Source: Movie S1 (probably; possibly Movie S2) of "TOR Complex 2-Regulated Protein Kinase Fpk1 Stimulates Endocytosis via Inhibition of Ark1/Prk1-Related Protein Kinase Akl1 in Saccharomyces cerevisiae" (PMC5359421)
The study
The authors ask whether the budding yeast (Saccharomyces cerevisiae) protein kinase Fpk1 acts on another kinase, Akl1, which is related to kinases that control actin patch-mediated endocytosis, and whether this affects endocytosis.

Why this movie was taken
It is one of a pair comparing live cells with normal Akl1 (probably this file) and cells with Akl1(S960A S1072A), in which the two Fpk1 consensus sites are changed to alanine. Both strains express Sla1-GFP (green), a protein needed for cortical actin assembly at endocytic sites, and Abp1-RFP (red), a marker of actin patches. Yellow is overlap. Single panel, fluorescence video microscopy at 25°C, 100 frames; the frame interval is not given. Scale bar 2 µm. The thin green line at the right edge is not explained.

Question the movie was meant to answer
How do Sla1 and Abp1 patches behave over time at the cell cortex, how long does each Sla1 patch last, and do patches move inward?

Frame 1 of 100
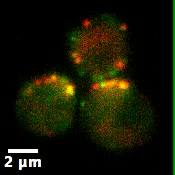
These budding yeast cells are running clathrin-mediated endocytosis at many small cortical sites, each at its own stage. In work on wild-type yeast, Sla1 joins the coat with Pan1 and End3, binds cargo and helps restrain the actin nucleation promoter Las17. Arp2/3 then builds branched actin, which Abp1 binds, and actin growth drives the membrane inward against turgor. Sla1 leaves around scission, while Abp1 lingers briefly on the inward-moving vesicle. Ark1/Prk1-family kinases, Akl1's relatives, phosphorylate coat proteins and help take the machinery apart. The experiment asks whether Fpk1 acting on Akl1 tunes this cycle, so Sla1 lifetime and inward movement are the readouts; this strain probably carries normal Akl1.

This frame catches sites that fit the whole sequence: Sla1 alone, probably coats awaiting actin; Sla1 with Abp1, actively assembling actin; and Abp1 alone, probably after coat loss. Order can't be proven from one frame. Endocytosis is polarized in the two lower cells. One crowds its patches along one side of its cortex, and the other lines them up where it meets the upper cell, perhaps a mother–bud neck or division site. The upper cell's patches are spread around its cortex. Diffuse signal in the cell bodies probably includes unassembled cytosolic protein.

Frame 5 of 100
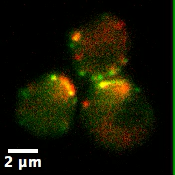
Individual endocytic sites now show the order that frame 1 could only suggest: coat, then actin, then coat loss. At the side of the lower right cell facing its left neighbour, a lone Sla1 patch gains Abp1 by frame 2. Abp1 then dominates, and by frame 5 little Sla1 remains on a patch about 0.2 µm farther inside. This fits Arp2/3 actin pulling the membrane in, then the coat coming apart around scission, though scission itself is not visible. In the upper cell, a Sla1 site on the left flank waits through frame 3, then recruits Abp1 on its cytoplasmic side and shifts inward.

Older Abp1-only patches there fade or vanish, consistent with actin disassembly. Several Sla1 patches near the contact with the lower cell stay largely Abp1-free, so the wait before actin varies more than the actin phase seen here. The crowded cortices of the lower cells remain polarized, but their patches overlap too much to time individually.

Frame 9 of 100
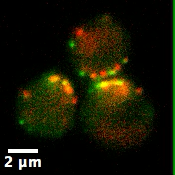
Coats that had been waiting are now committing to actin assembly, and once they do, the rest of the cycle runs quickly. In the upper cell, two Sla1 patches beside the contact gain Abp1 around frame 7. By frame 9 they are mostly Abp1 and lie about 0.1–0.2 µm deeper in that cell, as expected if actin pulls the membrane in and the coat then disassembles. Sla1 sites on the outer flanks of both lower cells make the same switch, although their inward movement is not resolved.

The trigger seems local to each site: of the two Sla1 patches flanking the pair, one is only beginning to gain Abp1 at frames 8–9, and the other shows faint Abp1 at frames 7–8 that does not last. On the left flank, one Sla1 patch strengthens without Abp1 while its neighbour, followed earlier, loses Sla1 and then dims. In the lower right cell, the patch that gained Abp1 by frame 2 is gone by frame 7, so its actin phase lasted roughly five frames. Prompt coat loss and actin turnover are consistent with working Ark1/Prk1-family kinases, but do not isolate Akl1's part.

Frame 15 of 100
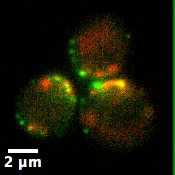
The left flank of the upper cell now runs one full endocytic cycle in view. The Sla1 coat that had been strengthening alone gains Abp1 at frame 10, is mostly Abp1 by frame 12, and shifts about 0.2 µm inward before vanishing by frame 15. Its actin phase, again about five frames, matches the earlier one, so actin assembly and turnover look similarly timed even though coats wait for different periods. New Sla1 patches line the same flank from frame 13, so fresh coats form as the old site clears.

Age alone does not set the trigger. In the lower left cell, a Sla1 patch on the outer flank persists without Abp1 while a neighbour that was barely visible at frame 9 brightens and gains Abp1 by frame 15. Of the two coats flanking the pair beside the contact, one is rich in Abp1 by frame 10; the other brightens but still carries little. Perhaps coat maturation or local release of Las17 inhibition differs between them.

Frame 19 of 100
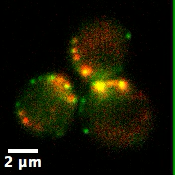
Many waiting coats now start actin assembly within a few frames. In the upper cell, the holdout beside the contact gains Abp1 on its cytoplasmic side at frame 16. By frame 19 it is a large Abp1-rich patch with Sla1 still at its core, about 0.3 µm farther inside, so coat loss is under way but unfinished. On the left flank, the Sla1 patches first seen around frame 13 recruit Abp1 at frames 18–19. The faintest is already mostly Abp1, so the amount of Sla1 alone probably does not set the trigger.

In the lower left cell, the persistent outer-flank coat and the coat next to it also fire. The first is nearly all Abp1 and has moved inward by frame 19, while their older neighbour fades as its actin turns over. The lower right cell's Sla1-rich cluster gains strong Abp1, probably from several overlapping sites.

Isolated coats on the upper cell's right flank and at the lower right cell's edge still wait. This clustered firing could reflect shared local conditions or simply chance.

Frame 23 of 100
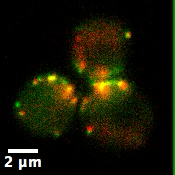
Waiting coats keep firing while the previous cohort finishes. On the upper cell's left flank, the three neighbouring sites lose their remaining Sla1 by frame 21, stay as Abp1-only patches through frame 22, then fade together at frame 23. Actin thus outlasts the coat by about two frames, within the same roughly five-frame actin phase. The larger patch beside the contact loses Sla1 by frame 21 but keeps Abp1 through frame 22, about seven frames in all, perhaps because it carried more actin or held overlapping sites.

The isolated coats also commit. At the lower right cell's edge, Abp1 joins Sla1 at frames 21–22; by frame 23 it sits about 0.3 µm inward, with residual Sla1 on its cortical side. The upper cell's right-flank coat gains Abp1 only at frame 23, so even long waits can end in actin assembly.

Between the lower right cell's two clusters, Sla1 replaces an Abp1-rich stretch, probably as new coats assemble where older actin has turned over.

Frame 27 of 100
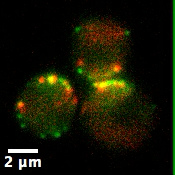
Even a coat that waited a long time finishes quickly once actin starts. On the upper cell's right flank, the coat that gained Abp1 at frame 23 has lost nearly all its Sla1 by frame 26 and its Abp1 by frame 27, a four-frame actin phase with only about 0.1 µm of inward movement, perhaps because the invagination lies partly out of plane. A fresh Sla1 coat already stands beside the vacated site. The patch at the lower right cell's edge clears by frame 26, again after about five frames of Abp1. On the lower left cell's outer flank, a waiting Sla1 patch gains Abp1 at frame 25 and shifts about 0.2 µm inward.

New Sla1 coats now appear along the lower left cell's sparse far side and at the upper cell's far left corner, so polarization is a bias, not an exclusion. Along the lower right cell's contact, the deep Abp1 mass shrinks while cortical Sla1 becomes a more continuous line, probably because older actin is turning over beneath coats still assembling or waiting.

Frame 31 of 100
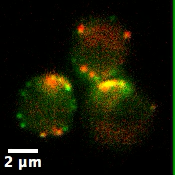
Coats on sparsely used cortex now run the same actin program as those in the crowded zones. In the upper cell, the two far-corner Sla1 coats, about 3 µm apart, both gain Abp1 at frame 29 and are mostly Abp1 by frame 31. Shared local conditions cannot easily explain such distant sites, so chance or a cell-wide influence is more likely here. On the left flank near the contact, a Sla1 coat also recruits Abp1 at frame 29 and moves about 0.3 µm inward as Sla1 fades; its neighbour follows at frame 30.

In the lower left cell, two far-side coats switch to Abp1 over frames 29–31. The outer-flank patch that gained Abp1 at frame 25 is gone by frame 31, yet two Sla1 coats beside it still wait, and fainter ones assemble nearby.

Along the lower right cell's contact, Abp1 spreads under the Sla1 line, supporting the idea that these coats were awaiting actin.

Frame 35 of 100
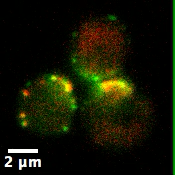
An actin patch now appears to leave the cortex, the clearest sign so far that a vesicle has come free. At the upper cell's far left corner, an Abp1 patch with almost no Sla1 travels roughly 0.4 µm over frames 32–34, into the cytoplasm, dimming as it goes. This fits actin disassembling on a detached vesicle, though the membrane itself is unlabelled. Its far right counterpart fades near the cortex by frame 34, so both actin phases last about five or six frames. The two left-flank sites also clear by frame 34, and Sla1 builds up there without Abp1.

On the lower left cell's outer flank, the two waiting coats gain Abp1 at frames 34 and 35. A coat that was fainter at frame 31 gains it at frame 34 and is already mostly Abp1 at frame 35, more evidence against a trigger set by age or Sla1 amount. In that cell's crowded zone, the deep Abp1 mass disperses while a new Sla1 patch appears and gains Abp1 by frame 35.

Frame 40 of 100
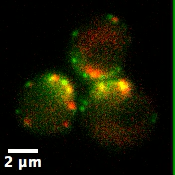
Neighbouring coats in the upper cell start actin assembly almost together, while others nearby hold back. Beside the contact, a bright Sla1 patch gains Abp1 on its cytoplasmic side at frame 36 and a neighbouring site follows by frame 37. By frame 40 they form a merged Abp1-rich mass about 0.3 µm inside, with Sla1 still at the cortex, probably coats yet to fire. At the cell's far end, opposite the contact, a long-waiting, elongated Sla1 patch gains Abp1 at only one end at frame 39, so it probably held two coats with separate triggers. Two left-flank coats still wait.

In the lower left cell, the patch that fired quickly at frame 34 is gone by frame 38, keeping actin turnover near four frames. Coats at the bottom and facing the neighbour gain Abp1 around frames 36–37 and soon lose Sla1.

The lower right cell's Abp1 band breaks into two foci as its middle turns over, leaving Sla1 there. New coats also assemble on its sparse sides, again showing that polarization is only a bias.

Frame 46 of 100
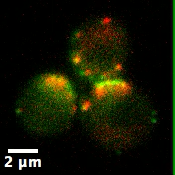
The elongated coat at the upper cell's far end now resolves into two sites, supporting separate triggers. Its first end releases Abp1 inward by roughly 0.4 µm over frames 40–42, stretched out and dimming, perhaps on a freed vesicle. It fades by about frame 43, just as the remaining Sla1 end gains Abp1; that second site is nearly all Abp1 and slightly deeper by frame 46. The two waiting left-flank coats also commit, at frames 43 and 45. The first has lost its Sla1 and is dimming by frame 46, while the second still overlaps Abp1. Near the contact, the Abp1 mass turns over by about frame 43, and Sla1 coats on either side then recruit actin.

In the lower right cell, two neighbouring coats facing the left cell start actin assembly around frames 42 and 44. Along its contact, Sla1 forms a sharper cortical line above deeper Abp1, probably because new coats assemble while older sites internalize. Its far-edge coats still wait. In the lower left cell's crowded zone, discrete Sla1 foci give way to Abp1, suggesting that many coats there have fired.

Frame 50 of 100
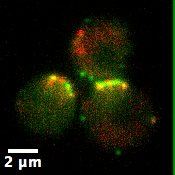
Actin turnover clears most of the last cohort while new coats assemble beside the vacated sites. On the lower left cell's outer flank, a Sla1 patch gains Abp1 around frames 46–47, loses Sla1 by 48, moves about 0.2 µm inward and is gone by 50. A site in the upper cell beside the contact runs nearly as fast, from mixed to Abp1-rich to absent over frames 46–50.

The upper cell's left flank differs: after losing Sla1 by frame 48, its Abp1 spreads along the cortex and persists at frame 50, probably because neighbouring or partly out-of-plane sites overlap rather than because one site turns over slowly.

Sla1 strengthens without Abp1 at two sites near the contact and at a new site on the lower right cell's left-facing side. That cell's right-edge coat, waiting since around frame 40, finally gains Abp1 by frame 50. Along its contact, the deep Abp1 disperses and fresh Abp1 joins the cortical Sla1 line, especially at its ends, as expected if the next coats are now firing.

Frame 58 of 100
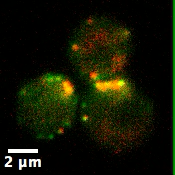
Most coats that were waiting at frame 50 have now triggered actin assembly, and wait length still varies from site to site. Beside the contact, the upper cell's two neighbouring coats fire in turn. The outer one gains Abp1 by frame 53, loses Sla1 by 55 and is gone by 58. The inner one stays Abp1-free until at least 55, then is Abp1-rich by 58. On the left flank, a Sla1 patch first clear at frame 53 gains Abp1 by 57, while an older coat at the cell's far end waits just as late. On the opposite flank, an Abp1 patch bright at frame 55 widens, drifts about 0.3 µm and dims by 58, perhaps on freed vesicles. The spread left-flank Abp1 noted at frame 50 disperses by 53, as expected if several sites were finishing together.

In the lower right cell, the coat opposite the contact gains Abp1 by 54, is Abp1-only at 57 and nearly gone at 58. Along its contact, Abp1 builds on the Sla1 line from about frame 51 to 57 while Sla1 stays bright, as expected if some of those coats are firing and others still wait. In the lower left cell's crowded zone, one actin focus clears and fresh Sla1 replaces it, so coat assembly restarts where turnover has finished.

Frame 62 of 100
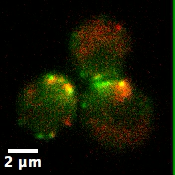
Actin turnover and actin growth now separate along the lower right cell's contact. At the end nearer the left cell, Abp1 holds through frame 60, then clears by 62, leaving a cortical Sla1 line. At the other end Sla1 stays bright while Abp1 spreads up to about 1 µm inside, probably several overlapping sites internalizing together. The surviving Sla1 means that some coats there have not fired, or that new ones formed quickly.

Isolated sites are clearer. The lower right cell's left-facing patch goes from mixed to Abp1-rich as it moves inward, then is essentially gone by 61, while the Sla1 coat beside it still waits. In the upper cell, the inner patch near the contact fades by 61 and the adjacent Sla1 coat gains Abp1 at 62; the far right site becomes Abp1-only. In the lower left cell, one patch on the lower side facing its neighbour clears as the coat next to it switches to Abp1, and of two paired coats at the bottom, only one recruits actin.

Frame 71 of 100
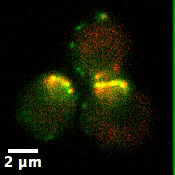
Actin assembly along the lower right cell's contact swaps ends. The deep Abp1 mass at one end clears by frame 65, while the Sla1 line nearer the left cell recruits Abp1, which spreads inward by 67. The vacated end stays Sla1-rich until about 69, then gains Abp1, and by 71 nearly the whole line carries both markers. Neighbouring groups of coats thus seem to cycle out of phase, although individual sites there remain unresolved.

In the upper cell, a far-left coat that is Sla1-only at 65 gains Abp1 by 67, is mostly Abp1 at 68 and vanishes by 71, as Sla1 coats appear on either side. Beside the contact, another coat gains Abp1 at 68 and moves about 0.2 µm inward, with no clear Sla1 left by 71. The coat at the cell's far end builds from 63 but recruits Abp1 only by 71. The lower left cell's second bottom coat fires by 65 and clears by 68, whereas the lower right cell's left-facing coat still waits. Variable waiting and rapid completion both persist.

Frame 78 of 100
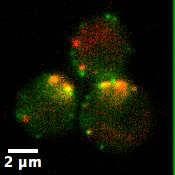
Three coats along the upper cell's left flank now start actin assembly one after another, each finishing its coat phase quickly. The site nearest the far end is already mostly Abp1 at frame 75, Abp1-only by 76–77 and gone by 78. The middle coat stays Abp1-free through 75, gains Abp1 on its cytoplasmic side at 76, and by 78 has lost its Sla1 and moved about 0.2 µm inward. One of the lower pair fires at 77 while its partner still waits, so any signal passing along the flank would have skipped that neighbour; staggered chance firing is simpler.

The far-end coat is Abp1-rich at 72–73 and clears by 76, as two new Sla1 coats form beside it. In the lower right cell, a left-facing coat that has held its place since about frame 52 shows weak Abp1 by 78, the longest wait followed so far, and another coat farther along that side fires too. Along its contact, Abp1 comes to dominate at one end, with fresh cortical Sla1 foci, suggesting coat loss and renewal side by side.

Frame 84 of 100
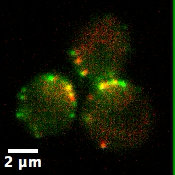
Actin assembly is controlled site by site, even between coats less than half a micrometre apart. In the upper cell's lower left-flank pair, the patch that fired at frame 77 is Abp1-only by 79 and gone by 82. Its partner keeps bright Sla1 throughout and gains Abp1 only at 83, on its cytoplasmic side. A neighbour's whole actin phase therefore neither triggered nor removed this coat. A fainter coat up the flank also fires at 83 and is mostly Abp1 by 84, again arguing against Sla1 amount as the trigger. The two far-end coats fire in turn, and both are gone by 84.

In the lower right cell, the long-waiting left-facing coat loses its Sla1 by 80 after only weak Abp1. The coat farther along that side, mixed at 78, moves inward as Abp1 and clears by 82, while the bottom coat fires at 82. At one end of its contact, cortical Abp1 drops at 80, deeper Abp1 follows by 84, and Sla1 rebuilds there. The lower left cell likewise gains Sla1-only coats along its outer flank, probably replenishing the waiting pool.

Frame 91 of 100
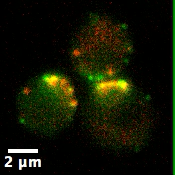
Actin assembly sweeps through much of the lower left cell's waiting pool, again with neighbours firing separately. Of the paired outer-flank coats, one gains Abp1 at frame 85, is Abp1-only by 87 and gone by 89; its partner waits until 89, then is essentially Abp1-only by 91. The pair facing the lower right cell behaves likewise: one clears by 90, just as the other recruits Abp1. In the crowded zone, a bright Sla1 patch gains Abp1 from 87 and keeps both markers, probably because several sites overlap.

In the upper cell, the left-flank coat that fired at 83 is Abp1-only by 87 and gone by 89, repeating the five-frame actin phase. The site above it appears to carry Abp1 about 0.5 µm inward and along the flank by 86, perhaps a freed vesicle. It passes close to a waiting Sla1 coat, which fires only at 90, so nearby actin is not an immediate trigger. Along the lower right cell's contact, the Sla1-rich end gains Abp1 by 89.

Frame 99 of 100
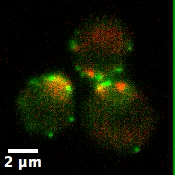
Endocytic sites keep completing the cycle to the end of the movie, while fresh coats refill the cortex. Along the lower right cell's contact, actin clears from the middle by frame 95 and Sla1 rebuilds there. At the bright end, Abp1 surrounds a Sla1 core at 95–96, then remains without clear Sla1 by 99, so coat loss again precedes actin loss, probably across several sites.

In the upper cell, three right-flank sites are Abp1-rich by frame 94 and clear by 98. Beside the contact, one of two neighbouring coats recruits actin at 94; the other does so by 98 and is mostly Abp1, about 0.2 µm deeper, at 99. The lower right cell's edge site carries Abp1 about 0.2 µm inward before vanishing by 99, perhaps on a freed vesicle, while its bottom coat waits throughout.

Variable waiting followed by rapid turnover thus persists. Attributing either phase to Akl1 phosphorylation requires the S960A S1072A movie and the frame interval.

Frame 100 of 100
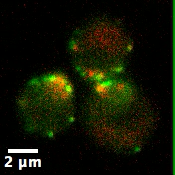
The last frame shows actin building at some sites while it comes apart at another. At one end of the lower right cell's contact, the Abp1 patch that had already lost its Sla1 dims sharply, completing the order of coat loss then actin loss. At the other end Abp1 becomes dominant just inside a Sla1 line that stays bright, probably several sites at different stages.

In the upper cell, a waiting coat beside the contact gains Abp1 on its cytoplasmic side, and the right-flank coat now carries both markers. On the left flank, an Abp1 focus sharpens just inside Sla1. The bottom coats of both lower cells still show little Abp1, so the movie ends before their Sla1 lifetimes can be measured.

Overall, isolated Sla1 patches wait for varying times, then usually finish within four to six frames of Abp1 arrival, many moving 0.1–0.3 µm inward. This movie alone cannot show whether Fpk1 acting on Akl1 sets either interval.

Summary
Budding yeast internalize membrane at many small cortical sites. Known work places Sla1 in a coat that forms first. Arp2/3 actin, marked by Abp1, then drives the membrane inward, and the coat and later the actin come apart. Isolated sites here follow that order throughout. A left-flank coat in the upper cell gains Abp1 at frame 10, is mostly Abp1 by 12 and vanishes by 15. Others repeat the sequence at frames 18–23, 29–34 and 83–89. The wait before actin varies, but most resolved sites clear four to six frames after Abp1 arrives. New coats keep replacing finished ones, so the cortex holds a mixed population from frame 1 to 100. The two lower cells keep concentrating sites on the same cortical zones, one of them along the contact with the upper cell. There, cortical Sla1 and deeper Abp1 wax and wane (frames 46, 62–71 and 95–100), although a few coats also form elsewhere.

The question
The movie answers partly. Sla1 patches assemble at the cortex, gain Abp1, often on the cytoplasmic side, and lose Sla1 before Abp1 (frames 1–5, 10–15 and 18–23). Isolated Sla1 patches typically last about 10 frames, from roughly 8 (13–21) to 28 (52–79), mostly because waiting varies; isolated Abp1 patches typically last five. Without the frame interval these cannot become seconds. Many patches move inward 0.1–0.3 µm, though a small fixed offset between the two channels makes shifts look larger on left-facing cortex than on right-facing cortex. A few Abp1 patches travel 0.4–0.5 µm, probably on freed vesicles (frames 32–34, 40–42 and 83–86). Crowded zones cannot be timed. In other work, Akl1 that Fpk1 cannot phosphorylate roughly halved the residence of the coat protein Pan1 and of Abp1 (PMC6078453). In the paired movie, isolated patches last a similar number of frames (Sla1 about nine, Abp1 five), so these few cells show no clear difference if the frame intervals match. Testing Akl1 needs that interval, more cells and confirmation of this strain.

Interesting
First, waiting varies while the actin phase is fairly uniform, and faint coats sometimes fire before bright ones (frames 18–19 and 34–35). This suggests a commitment step not set by Sla1 amount alone; a rise in Pan1 has been proposed as a trigger for site maturation (PMC11451990). I am moderately confident. Automated tracking with cargo, Pan1 and Las17 markers would test which predicts firing.

Second, coats less than 0.5 µm apart fire separately. One site's whole actin phase, from frame 77 to 82, left its partner waiting until 83. Site-by-site control is likely, but chance coordination is untested. Firing times could be compared with randomized neighbours, or actin triggered locally with an optogenetic Las17 activator.

Third, opposite ends of the lower right cell's contact become actin-rich in turn at frames 62–71. Over the whole movie, however, Abp1 at the two ends is uncorrelated, so this is probably unsynchronized overlapping sites rather than local depletion and recovery of shared factors. Faster super-resolution imaging could separate the sites, and a septin or myosin marker could show whether this is a division neck.

